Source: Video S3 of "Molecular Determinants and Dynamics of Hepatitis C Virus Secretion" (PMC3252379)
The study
The authors combine an RNAi analysis of host genes with live imaging of the hepatitis C virus (HCV) capsid protein, core, in Huh-7.5 human hepatoma cells. Core carries a small tetracysteine tag (TC-core) that binds the fluorescent dye ReAsH.

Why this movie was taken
It belongs to a comparison of three tagged viral RNAs: TC-core, a bicistronic version, and a bicistronic version lacking NS2, a viral protein needed for virion assembly. According to its caption, this movie is the bicistronic one, which keeps NS2; an EMCV IRES separates NS2 from NS3. Cells were electroporated with the RNA, stained with ReAsH 72 h later, and filmed live on a spinning-disk confocal microscope. Single grey panel; bright signal is ReAsH-labelled core. The printed clock runs from 0 to 150 s over 31 frames, about 5 s apart if evenly spaced, although the text states one 200 ms exposure every 2 s. No scale bar is visible. The dye bleaches quickly.

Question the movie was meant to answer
Do core puncta in cells carrying this bicistronic RNA change position over time, and if so, how?

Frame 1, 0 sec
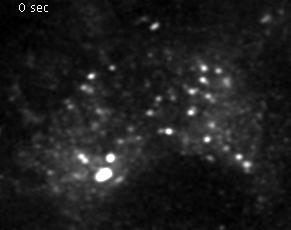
Hepatitis C virus core, the capsid protein, is cut from a polyprotein made at the ER. From other work, mature core then coats lipid droplets and is drawn back to nearby ER membranes, where NS2 helps bring the envelope proteins and replication machinery together. New particles bud into the ER and leave through the secretory pathway, with carriers typically hauled along microtubules. In this RNA the EMCV IRES starts separate translation of NS3 onward, but NS2 is still made, so assembly should remain possible. The movie asks whether core then joins moving structures or stays parked.

At the start, these hepatoma cells hold core mainly in many separate puncta scattered through the cytoplasm, over a weak haze that may be ER-associated core or nonspecific ReAsH. One much larger, saturated body sits among several bright neighbours, probably core massed on lipid droplets or aggregated. The small puncta are blurred by diffraction, so each could be a single particle, a vesicle carrying several, or a small droplet-bound pool. Some are paired or have dim tails, which could mean adjacent structures or slight movement during exposure. Without cell-border, droplet or Golgi markers, a still frame cannot identify them; their behaviour over the next 150 s will have to separate mobile from anchored core.

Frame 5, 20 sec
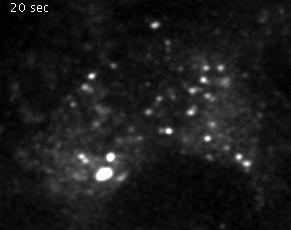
Most core in this cell is held in place over these 20 s. The large body, the bright punctum beside it and most small puncta keep their positions, which fits attachment to lipid droplets or ER, or slow, confined vesicles. Several dim partners stay beside the same bright puncta, so those pairs are probably neighbouring structures rather than blur from movement.

A minority is less settled. Two neighbouring puncta at the upper edge of the dense cluster shift slightly, and one steps back and forth, as a loosely tethered structure might. Above that cluster, a single spot at 10 s becomes two by 15 s, one near the original place and one further outward, and by 20 s both lie slightly further out. A fainter punctum on their inner side stays put, so the local cytoplasm is not moving as a whole. One reading is that two carriers lay together and motors began to draw them outward; another is that the outer one came into focus. At 5 s sampling their identities cannot be followed with certainty.

A distant punctum dims in place, more likely from bleaching or focus loss than from secretion.

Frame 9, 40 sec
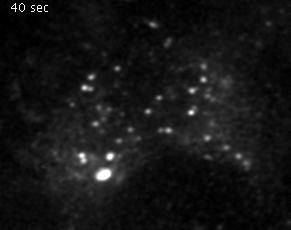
Most core is still anchored: the large body, its bright companion and most small puncta hold their positions, and several close pairs persist. One pair beside the large body pivots slightly without separating, which suggests local rearrangement on a shared or neighbouring membrane. The bright elongated signal farthest from the large body also rocks: it swings through roughly 50 degrees between 20 and 30 s, then back and forth, with little net movement, as a structure held at one point would.

The clearest mover is one of the two puncta at the upper edge of the dense cluster. It creeps inward in short steps from 20 s, dimming as it goes; at 35 s only a faint trace remains further along the same line, and by 40 s it is lost. Its neighbour hardly moves, so the step is its own. A faint spot that appears deeper in the cluster at 35 s is present beside that trace, so it is probably a different structure. The dim pair that appeared to move outward earlier has stalled, closing into a short rod that turns, so any motor-driven run was brief.

Puncta on the large body's side hold or gain brightness while many in the dense cluster fade. Bleaching alone cannot explain both; a slight focus or cell-height shift probably can, so neither trend shows core assembly or release.

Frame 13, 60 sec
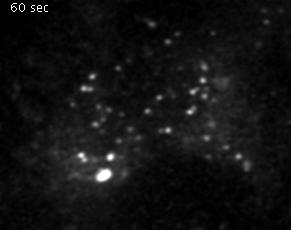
Most core remains anchored for the first minute: the large body, its bright companion and the central puncta hold their positions, and close pairs there persist.

The clearest movement is in the dim pair above the dense cluster. One partner stays put while the other slides away from the cluster, separating slightly by 50 s and covering most of the distance between 55 and 60 s. Such an uneven, directed run fits a carrier picked up by a motor after a pause, probably on a microtubule, though no microtubule marker confirms this. The split shows that the two were separable structures. It also suggests that the earlier stall was a pause rather than the end of transport.

Inside the dense cluster, one punctum shifts slightly inward and brightens between 55 and 60 s, and a nearby close pair appears more stretched out, consistent with tethered, local motion. A faint punctum beyond the cluster becomes easier to see at 60 s, but a fainter one was already close by at 40 to 55 s. It may have shifted or come into better focus, and it cannot be counted as newly formed core.

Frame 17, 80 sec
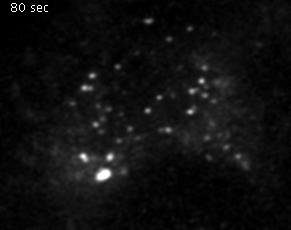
Most core is still parked at 80 s, but one carrier finishes a clear run, showing that mobile and anchored core coexist. In the upper pair, the partner that had split off continues outward along roughly the same heading, about doubling the gap. It covers most of that distance by 65 s, slows by 70 s, then barely moves. Run-and-pause behaviour fits intermittent motor engagement better than free diffusion. Its partner shifts only slightly, so whole-cell drift cannot explain the separation.

Beside the large body, two puncta close up gradually until they form a single elongated signal. They probably sit on flexible or shared membrane; at this resolution, neither fusion of compartments nor merging of core is shown. The large body, its bright companion and most central puncta stay in place, consistent with continued tethering.

A distant punctum fades stepwise without moving off, as bleaching or focus loss would predict, so it is not evidence of release.

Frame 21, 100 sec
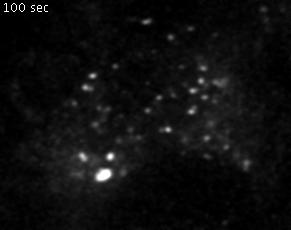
Core movement subsides: no punctum makes a clear long run over these 20 s. The two separated puncta above the dense cluster roughly keep their new spacing, and one creeps slightly, so the earlier carrier probably disengaged its motor or met a tether. Transport of core therefore looks episodic, with most structures parked at any moment.

What remains is local. The elongated signal farthest from the large body tilts nearly in place, and a close pair within the dense cluster reorients without separating, as structures on flexible membrane would. The elongated signal beside the large body stays two-lobed, further evidence against a completed merger there.

Between 85 and 90 s most puncta of the dense cluster brighten together, and the large body's companion, which had been dimming, recovers in the same step. A distant punctum almost lost at 80 s is back in the same place by 90 s. So many unconnected structures cannot gain core at once; the cell probably moved back toward focus, and the faint peripheral puncta that become visible then need not have arrived. At the far edge of the cluster, one punctum fades as its neighbour brightens in the same interval, without visible transfer between them, so this too may be a focus change.

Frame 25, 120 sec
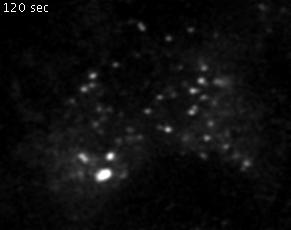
Core movement stays mostly local, but one structure that had been tilting and creeping slowly now changes position more abruptly. The elongated signal farthest from the large body creeps until 115 s, then swings to a steeper angle and shifts inward by less than its own length by 120 s. Turning and moving together suggests that two linked puncta, or one elongated carrier, pivoted on a tether or was briefly pulled by a motor. The step is too short to tell these apart.

On the large body's side of the cell, a compact elongated signal some distance above that body resolves into two puncta. A gap opens from 105 to 110 s and the dimmer partner then swings around the brighter one, so these were neighbouring structures. Neither leaves the area, so this fits flexible anchoring better than transport.

The large body, its bright companion and most of the dense cluster hold still, as tethered core would. The earlier runner and its former partner shift only slightly. A compact spot in the hazy patch beside the cluster brightens only at 115 s, probably a focus fluctuation rather than arriving core.

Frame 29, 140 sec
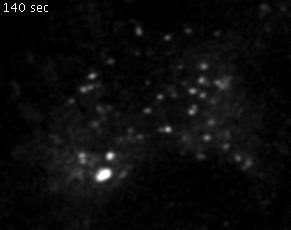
Core stays largely tethered, and the movement that remains is slow and local. The elongated signal farthest from the large body keeps turning and creeping inward until about 135 s, then stalls. A gradual shift of about its own length or less, coupled to rotation, fits a structure pivoting on a flexible attachment better than a sustained motor run.

Beside the large body, the two-lobed signal turns steeper and separates into two puncta by 140 s, strengthening the case that these were neighbours that never merged. Farther above that body, the pair that had opened a gap closes into a short row again, as structures on shared or adjoining membrane could. A smaller punctum near that pair keeps its place, so the pair's rearrangement is not a shift of the whole region.

At the dense cluster's far edge, one punctum brightens from about 130 s while its neighbour dims and spreads, reversing their earlier swap in brightness. A reversible swap is easier to explain by small focus or height changes than by core passing between them. The hazy patch also becomes lumpier, probably several unresolved puncta shifting or changing focus. Neither change demonstrates core transfer or release.

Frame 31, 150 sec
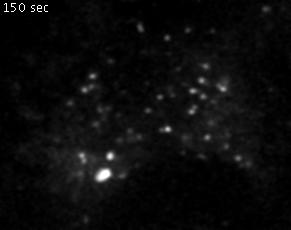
Core ends the movie mostly tethered, with two short new displacements. An elongated signal beyond the upper edges of the two groups, apparently the one that pivoted earlier, steps outward by 145 s, then only tilts and shifts slightly. This outward reversal could be a brief motor pull or recoil on a flexible attachment; the step is too short to choose. On the large body's side, a small punctum near the close pair farther above that body, steady from 120 to 140 s, also jumps by about its own width, away from the pair, and stays there at 150 s, while its neighbours hold still. That too looks like a local slip or brief pull rather than a run.

In the hazy patch, a compact punctum stands out at one edge by 145 s and persists to 150 s. This supports unresolved core structures there, although refocusing or local rearrangement could have exposed it. The large body, its companion and most clustered puncta hold still, while the neighbouring two-lobed signal tilts slightly.

Over 150 s, core in this cell is mainly confined, with occasional short runs, pauses and pivots. That is compatible with a few carriers moving among anchored pools, but this movie cannot show whether the moving core is in virions, is secreted or depends on NS2.

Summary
From other work, HCV core made at the ER loads onto lipid droplets, returns to ER membranes for assembly, and leaves in secretory carriers; core on droplets hardly moves, whereas separate core puncta travel along microtubules (PMC3197604). This RNA still makes NS2, so assembly should be possible. In this cell, most core stays confined for 150 s: the large body, its bright companion and most small puncta remain near their starting positions, as core anchored to droplets or ER would. A minority moves. One punctum at the dense cluster's upper edge creeps inward from 20 to 35 s, fading, then is lost. One partner of the dim upper pair leaves the other, covering most of its path at about 55–65 s, and is nearly parked by 80 s, suggesting brief motor engagement. An elongated structure rocks within the first 30 s, then creeps from about 60 s and turns most clearly at 120 s. Beside the large body, two puncta close together by 80 s and separate again by 140 s. Bleaching and focus shifts probably explain most brightness changes, such as the near-simultaneous brightening of the dense cluster at 90 s; no release is shown.

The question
Partly. Some core puncta do change position, but most do not: of 44 that could be followed almost throughout, 31 end within about one punctum's width of their start, although such tracking favours structures that stay put. The clearest mover is in the upper pair: close together at 40 s, widely separated at 80 s and similarly spaced at 120 and 150 s, while central puncta hold still, which excludes whole-cell drift. Other movers creep, pivot or wander locally, such as the elongated structure between 80 and 120 s. The pattern is confinement with rare runs and pauses. Motor transport is an inference, because microtubules are unmarked, sampling every 5 s is sparse, and the missing scale bar prevents speeds in real units. Whether movement requires NS2 needs a comparison with the companion movies.

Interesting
First, several core puncta form lasting close pairs, and some pivot or part and close again. They could sit on opposite faces of one droplet or on linked ER. Their persistence is fairly certain; the linkage is a guess. Droplet and ER markers with super-resolution imaging would test it.

Second, core may move in two ways: the upper partner makes a short run, whereas the elongated structure rocks, creeps and rotates, ending more than twice its own length from its 0 s position. This could separate motor-driven carriers from structures dragged by moving membrane. I am moderately sure of the difference, though there are only one or two examples. Faster imaging with labelled tubulin, with and without nocodazole, would test it.

Third, the large body stays fixed while dimmer signal beside it changes shape. It could be a droplet-bound core store, since other work finds core caps on large immobile droplets (PMC3197604), or an inert aggregate; I have low confidence in either, and saturation hides its intensity changes. A droplet dye and photobleaching recovery at unsaturated exposure could separate them.

